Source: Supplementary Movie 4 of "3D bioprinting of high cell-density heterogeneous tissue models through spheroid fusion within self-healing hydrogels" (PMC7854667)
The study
The authors place spheroids one by one in a self-healing hyaluronic acid hydrogel, where neighbours fuse into larger tissues. They use this to build a model of focal scarring after a heart attack from human iPSC-derived cardiomyocytes and human cardiac fibroblasts.

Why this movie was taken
To record the mechanical behaviour of whole rings. Left ("Healthy"): a ring of eight healthy spheroids (4:1 cardiomyocytes to fibroblasts). Right ("Scarred"): seven healthy spheroids and one scarred spheroid (1:4); the movie does not mark which one is scarred. The labels are not present in the first frame. Rings were cultured 5 days in the gel, then removed into medium over a thin agarose layer that prevents attachment. Transmitted light, no fluorescent marker, 4x lens, 37 °C. The methods give 20 Hz acquisition; playback speed is not stated, and no clock or scale bar is visible in the frames supplied.

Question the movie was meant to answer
Do the rings move or change shape, where and with what timing around each ring, and do the two rings differ?

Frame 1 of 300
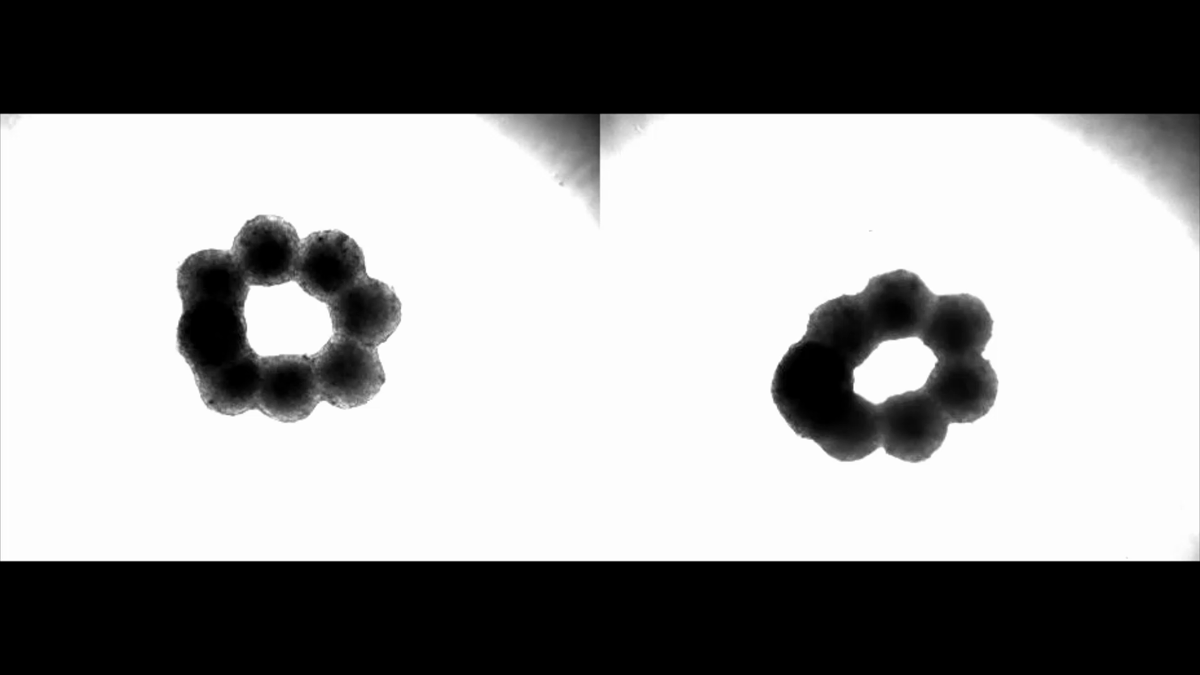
Each ring is a small closed loop of engineered heart muscle. iPSC-derived cardiomyocytes generally beat without outside pacing: an action potential brings in calcium, sarcomeres shorten, and gap junctions pass the excitation to neighbours. Cardiac fibroblasts do not twitch, but they hold the tissue together by pulling on it and depositing matrix. In the scarred spheroid, where fibroblasts outnumber cardiomyocytes four to one, active force should be weak and conduction probably slow or blocked, although excitation could still travel the other way around the loop. Because agarose prevents attachment, shortening can show directly as movement of the ring, so the movie tests whether the spheroids pull together and whether one fibrotic unit disturbs this.

After five days of culture, the spheroids have fused into continuous tissue: broad necks join neighbours and both central holes remain open, yet the scalloped outlines show that rounding into a smooth ring is incomplete. The healthy ring's eight units can still be told apart, whereas on one side of the scarred ring they have merged into a bulky, opaque mass. That opacity reflects thick or dense tissue and does not identify the scarred spheroid, since the healthy ring also has a very dark segment. A single frame cannot show whether either ring is contracting or relaxed.

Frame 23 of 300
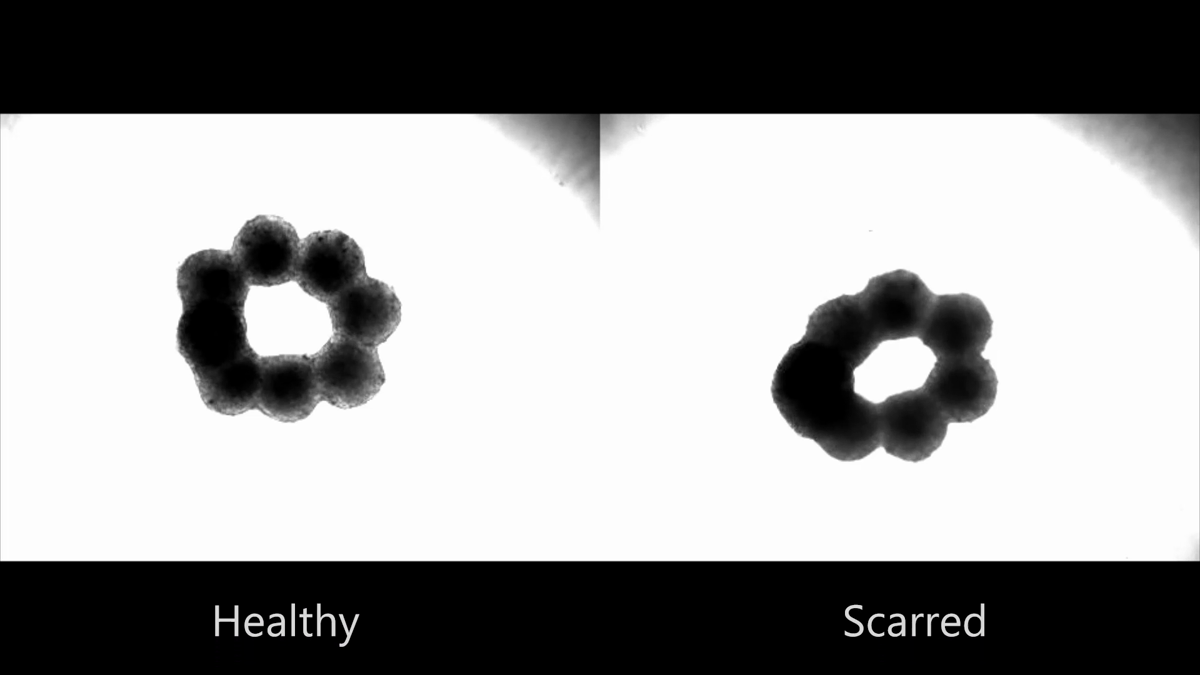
The scarred ring is probably finishing a relaxation that was already under way when recording began. Its central hole starts about 2% larger in area than at the end and shrinks quickly, by half within the first few frames, then creeps to a steady size by about frame 15. That fast fall with a slow tail is what relaxing heart muscle would give: cardiomyocytes clear calcium, crossbridges detach, and elastic matrix and fibroblast tension restore the resting shape. The unexpected part is the direction, because relaxation here closes the hole.

The healthy ring barely moves; its hole shrinks by only about 0.3%, perhaps the tail of an earlier beat, and its necks and scalloped margins stay in place. Cardiomyocytes in both rings are then probably between beats. Every third frame repeats the one before, as if a 20 Hz recording were shown at 30 frames per second; on that reading this interval lasts about 0.7 seconds, too short to judge rhythm. Fusion and compaction, which take hours to days, would not show here.

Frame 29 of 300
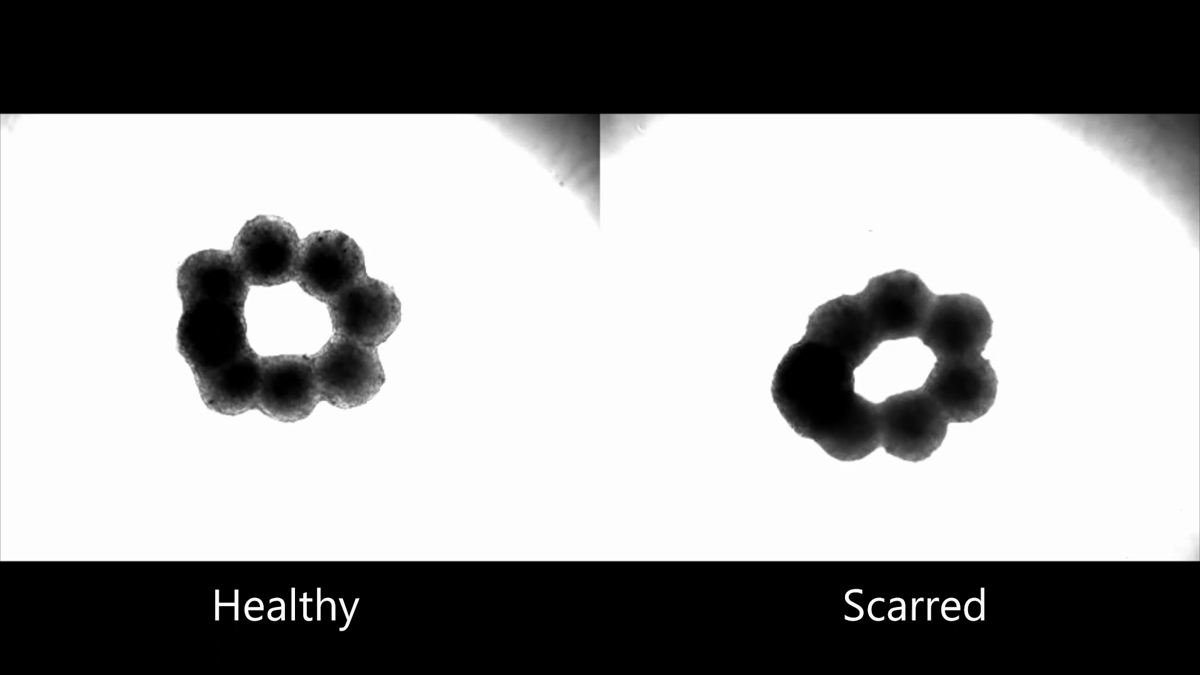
Both rings stay mechanically quiet. No spheroid shortens or is tugged by its neighbour at any point, and the central holes, necks and outer edges hold their positions, so the scarred ring has finished the relaxation it showed at the start and the healthy ring has not yet moved.

This fits cardiomyocytes resting between beats, with cytosolic calcium probably low and passive tension from fibroblasts and matrix setting the shape. A twitch in iPSC-derived heart tissue commonly lasts a few hundred milliseconds, so one strong enough to move the ring should have shown. Only about 0.2 seconds pass if a 20 Hz recording is played in real time, less than the usual interval between spontaneous beats, so the stillness says nothing yet about beating rate or conduction through the scarred unit.

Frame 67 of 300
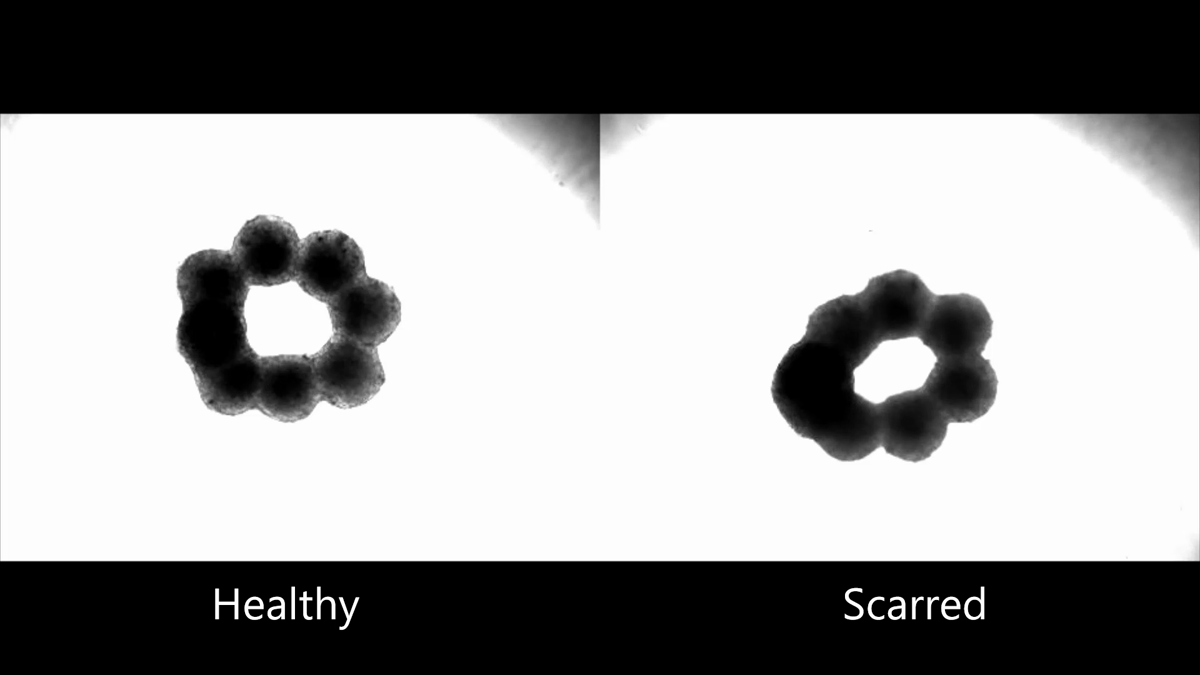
Both rings beat once. The healthy ring goes first, at frame 36: within about 0.1 seconds its spheroids move outward on all sides, the central hole opens by about 5% in area, and the notches beside its darkest spheroid become clearer. It holds this shape to about frame 41, is halfway back by frame 43 and nearly at rest by frame 47. The fast rise, short hold and slower fall with a long tail are the time course of a twitch: calcium enters, sarcomeres shorten, then calcium is cleared and elastic matrix restores the shape.

The scarred ring follows about 0.2 seconds later. It starts to move at frame 40, peaks at frames 43 to 45 with its hole about 4% larger, and settles by about frame 51. So one fibroblast-rich unit does not silence the ring. Its movement is uneven: the opaque mass and the units across the hole and below swing outward, while its upper neighbour and the spheroid beyond barely shift.

Muscle shortening along the loop should close the hole. Its opening suggests that the cells shorten mainly in another direction, such as through the spheroids' depth, or that the ring flexes flatter.

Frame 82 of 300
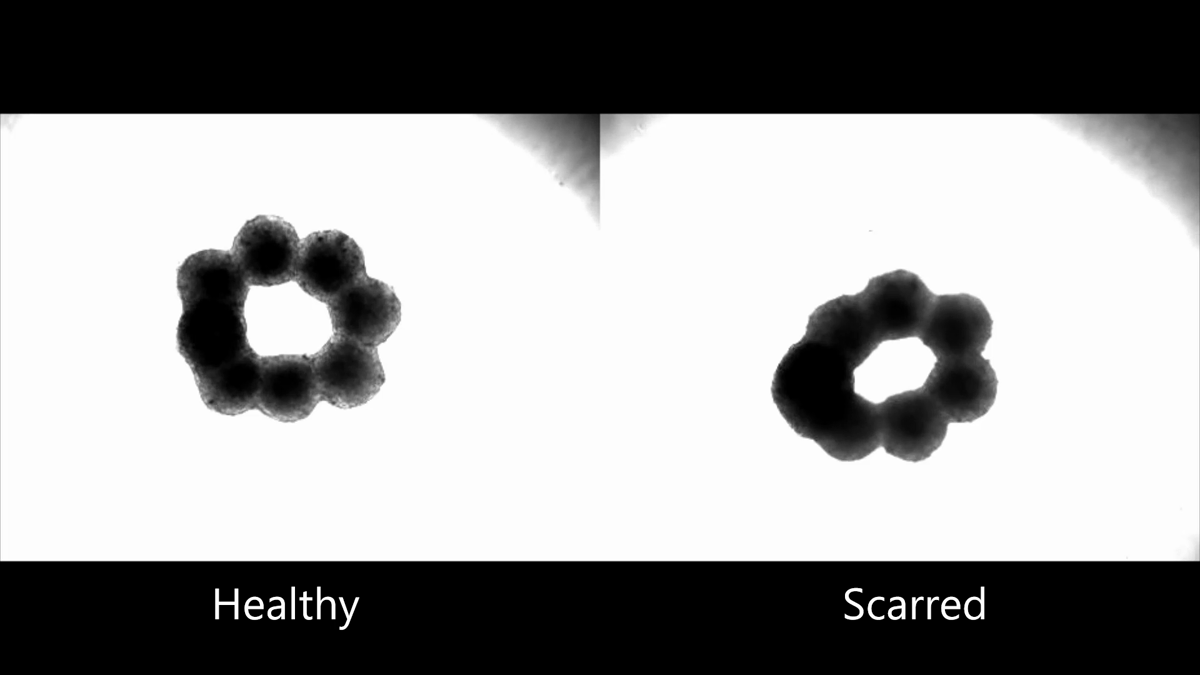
Both rings rest between beats. In the healthy ring, each spheroid keeps its place relative to its neighbours, the necks neither shorten nor stretch, and the central hole changes by no more than about 0.2% in area; the scarred ring is equally steady, including its bulky fused side. Each has returned to the shape it held before its beat, so the outward movement was fully reversible, as expected of a twitch and not of slipping or drift.

Calcium in the cardiomyocytes is probably low, few crossbridges are attached, and matrix and fibroblast tension set the shape. That passive tension appears near steady, since neither free-floating ring keeps tightening. The interval adds about 0.5 seconds if the recording plays in real time, which fits an ordinary pause after the previous beats, and it says nothing about a scar effect on force or conduction.

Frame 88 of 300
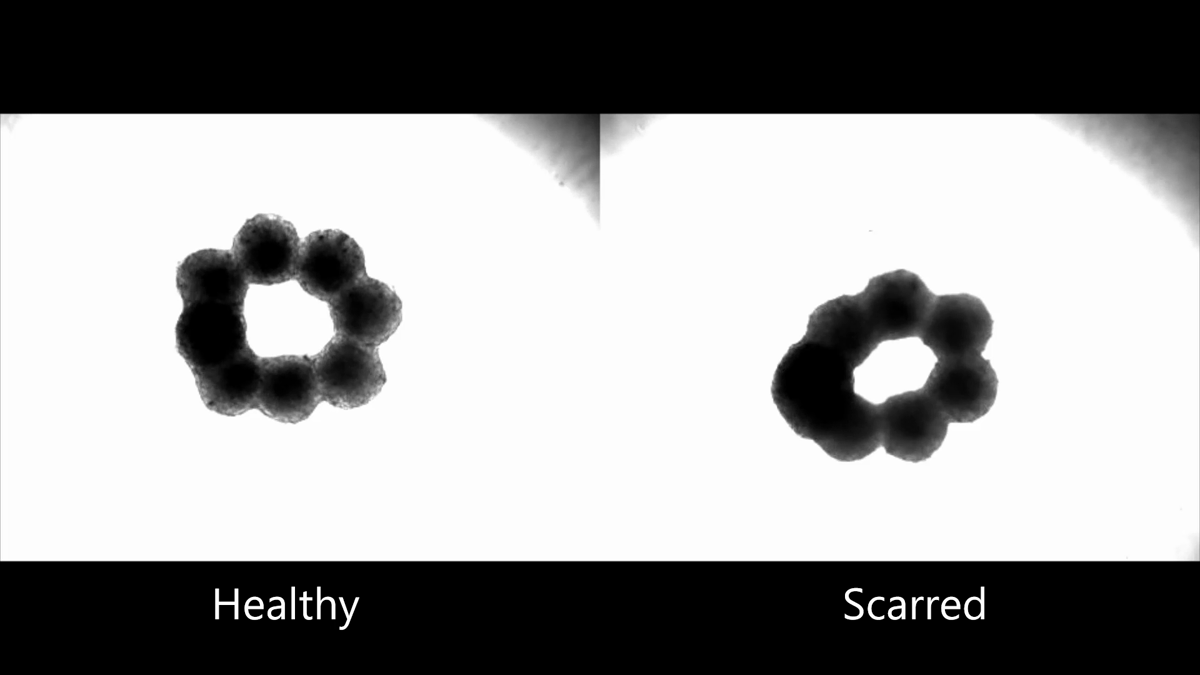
The healthy ring beats again. It is at rest until frame 83, then its outer spheroids move outward on all sides and the central hole opens by about 5% in area by frame 87, while the borders on either side of the darkest spheroid become clearer. Most of the rise is over within about 0.1 seconds, fast enough for calcium-triggered sarcomere shortening. The beat starts about 48 frames after the last one, or 1.6 seconds if a 20 Hz recording plays in real time, so cardiomyocytes in this ring are probably pacing it themselves.

The margins around the loop move within about one recorded image of each other. That suggests good electrical coupling across the fused necks, although mechanical pull and the 0.05-second sampling could hide a conduction delay.

The scarred ring starts its own beat only at the end of the interval: by frame 88 its hole has already opened by about 2%. It again follows the healthy ring, though by slightly less than before; as the two rings are separate tissues, this lag is a matter of two independent pacemakers and not of conduction.

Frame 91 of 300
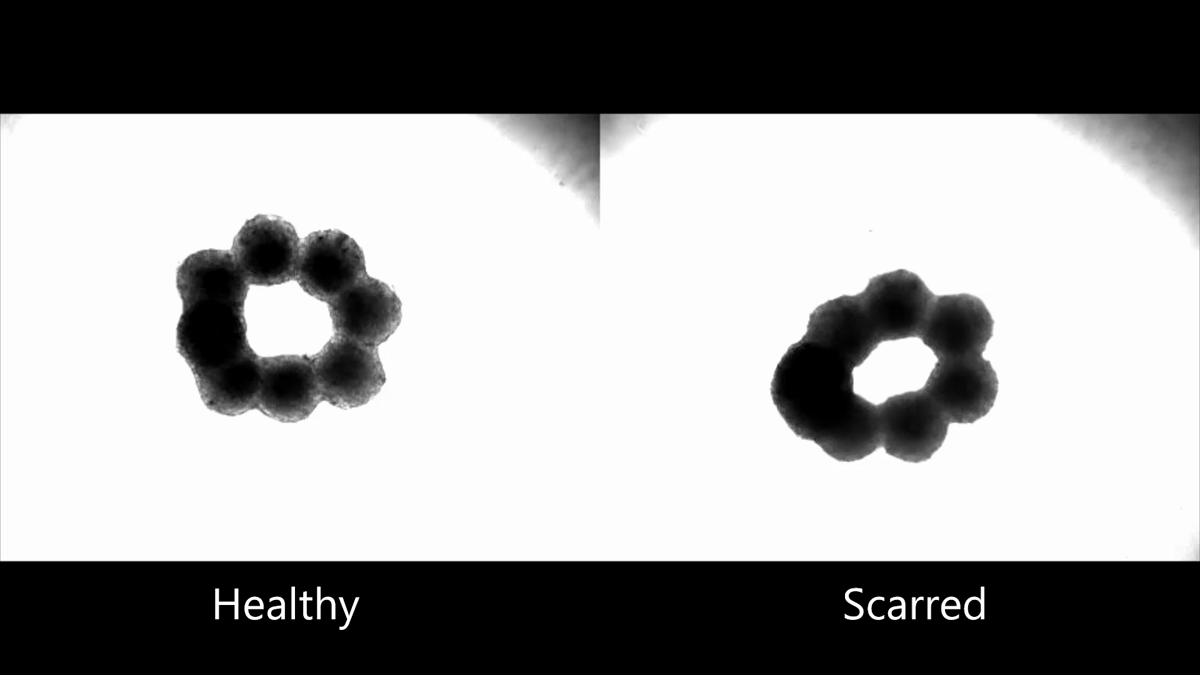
The two rings are out of phase: the scarred ring reaches its peak while the healthy ring begins to relax. In the scarred ring the central hole opens from about 2% to about 4% above its resting area, the opaque mass and the units across the hole and below move outward, and the border between the opaque mass and its upper neighbour becomes clearer, probably because these units are pulled apart or round up as they shorten. The upper neighbour and the spheroid beyond it hardly move. This repeats the uneven pattern of the previous beat, so it is a property of this ring, but unequal tissue thickness or a slight rocking of the loose ring could cause it as well as a stiff scar, so it does not locate the scarred spheroid.

In the healthy ring the spheroids start to move back inward after frame 89, and the hole has lost about half of its extra area by frame 91. Calcium removal and crossbridge detachment are probably under way. Only about 0.1 seconds pass, a fraction of a twitch.

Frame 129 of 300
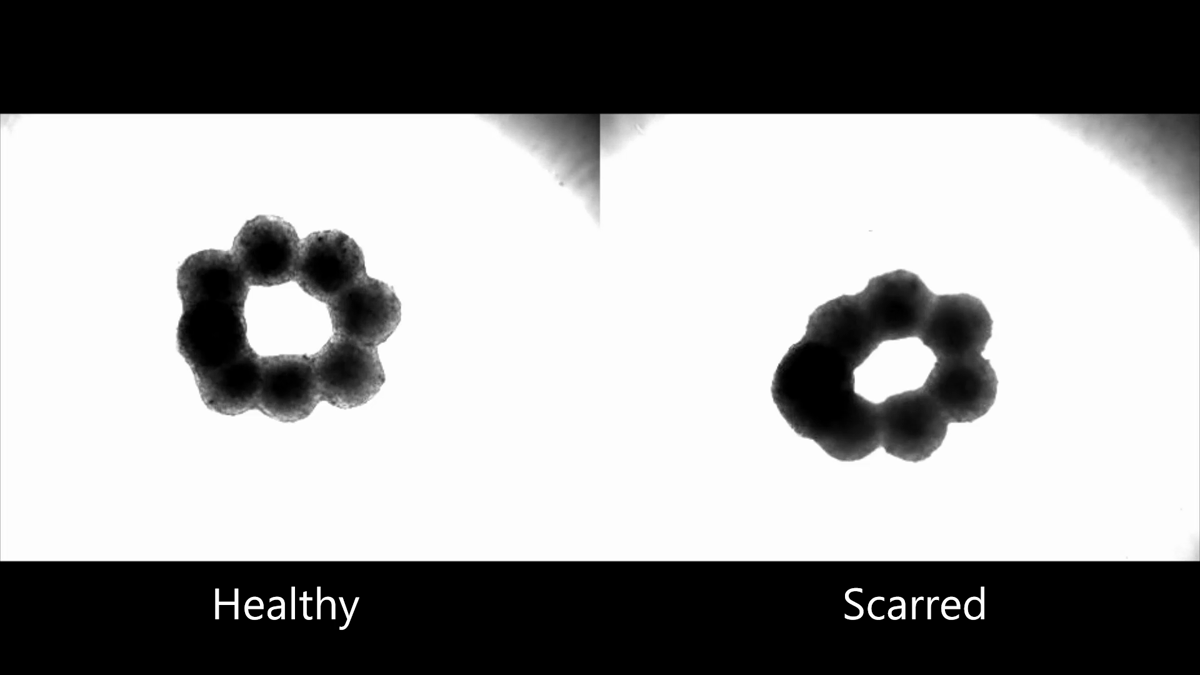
Both rings finish relaxing and then rest. The healthy ring, already halfway back, settles by about frame 96. The scarred ring holds its peak to frame 93, loses half of its extra hole area by about frame 96, and is nearly at rest by frame 99. In each, a fast return is followed by a slow creep lasting roughly another half second, as expected when most crossbridges detach together and the viscous matrix recovers more slowly. The border beside the scarred ring's opaque mass closes up again as the ring relaxes.

From then to frame 129 neither ring moves. Cardiomyocytes in both are probably in diastole, with passive matrix tension setting the shape, and the rings return to the outlines they had before the beat. The scarred ring's fall is about as quick as the healthy ring's, so this beat gives no sign that the fibroblast-rich unit slows relaxation of the loop as a whole.

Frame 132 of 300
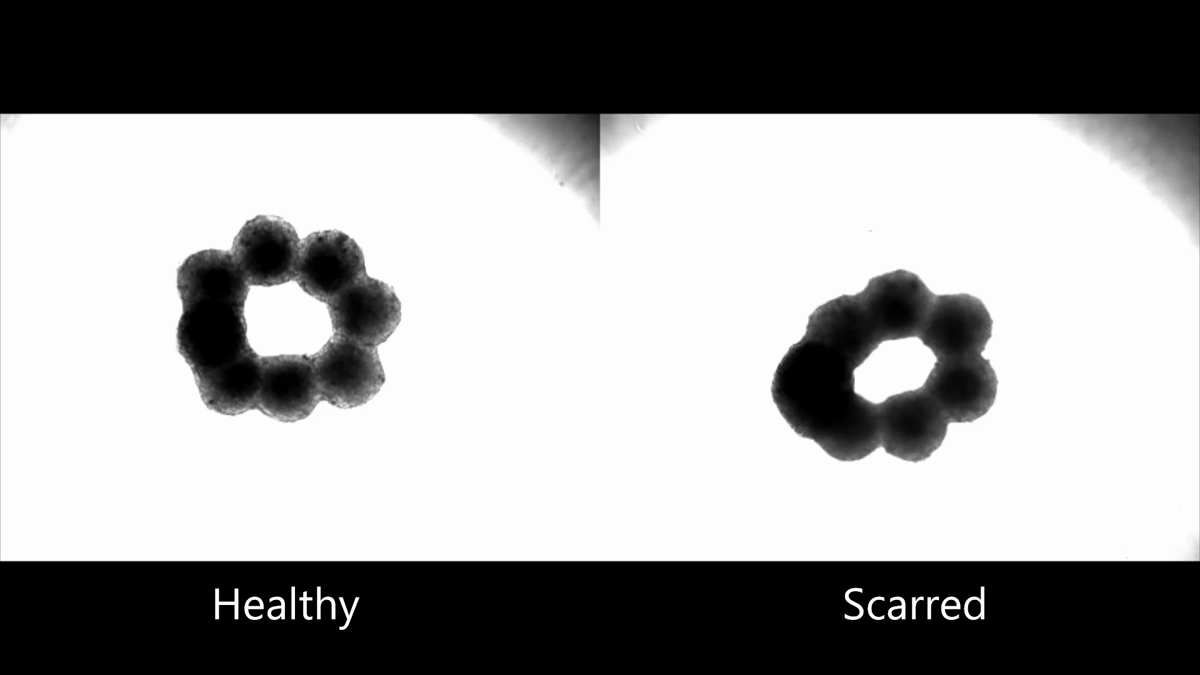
Both rings rest. In the scarred ring, the spheroids opposite the opaque mass keep their outlines and the necks between them neither shorten nor stretch; the healthy ring's hole and margins are equally still, with no change beyond about 0.2% in hole area.

The cardiomyocytes are probably between beats, with calcium low and fibroblast and matrix tension holding the rings in shape. At the healthy ring's earlier spacing of about 48 frames, its next beat should begin around frame 132. So brief a pause, about 0.1 seconds and shared by both rings, says nothing about the scar's effect on force or conduction.

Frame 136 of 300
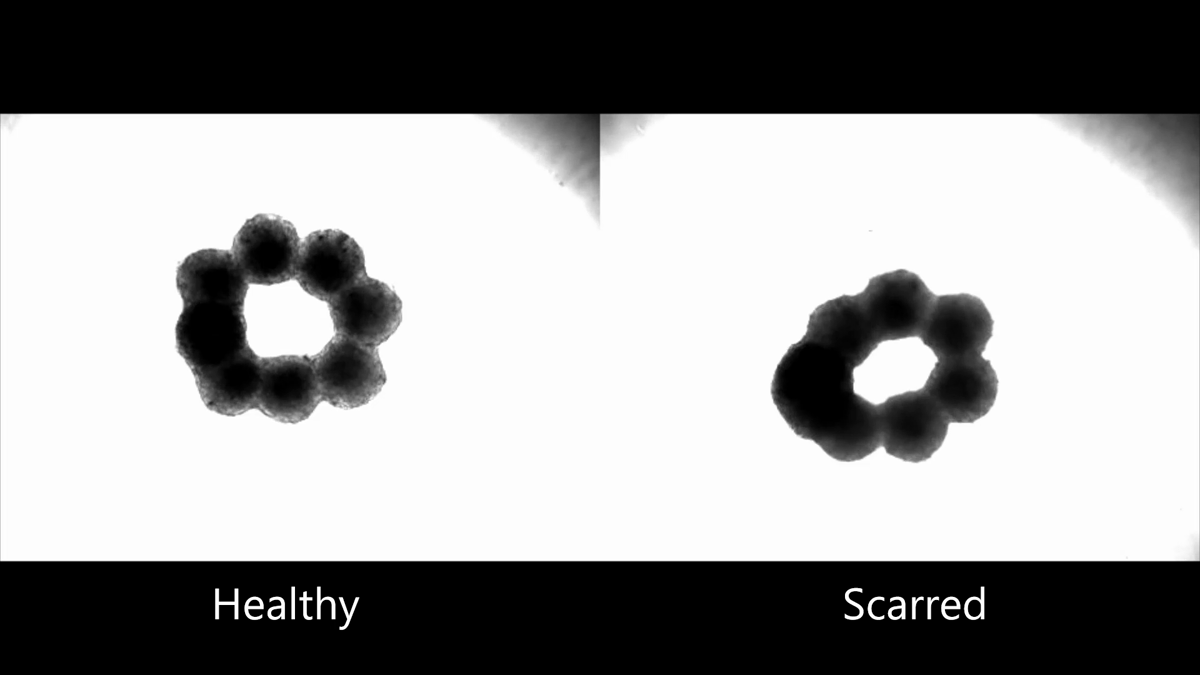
Both rings fire a third beat in this interval, almost together. The healthy ring starts at frame 133, about on the schedule set by its first two beats: its spheroids move outward at the top, bottom and both sides, the central hole opens by about 5% in area by frame 136, and the notches beside the darkest spheroid become clearer. This regular spacing of about 1.6 seconds, if a 20 Hz recording plays in real time, favours a stable pacemaker within the ring and makes chance tilting unlikely.

The scarred ring starts two frames later, at frame 135, and by frame 136 its hole has opened by nearly 4%, with the opaque mass and the opposite side swinging outward and the upper arc almost fixed. Its lag behind the healthy ring has shrunk from about 0.2 seconds at the first beat to less than 0.1 seconds. The scarred ring must therefore have the slightly shorter cycle. Separate tissues with their own pacemakers would slide past each other in this way, whereas a shared disturbance of the dish or microscope would not.

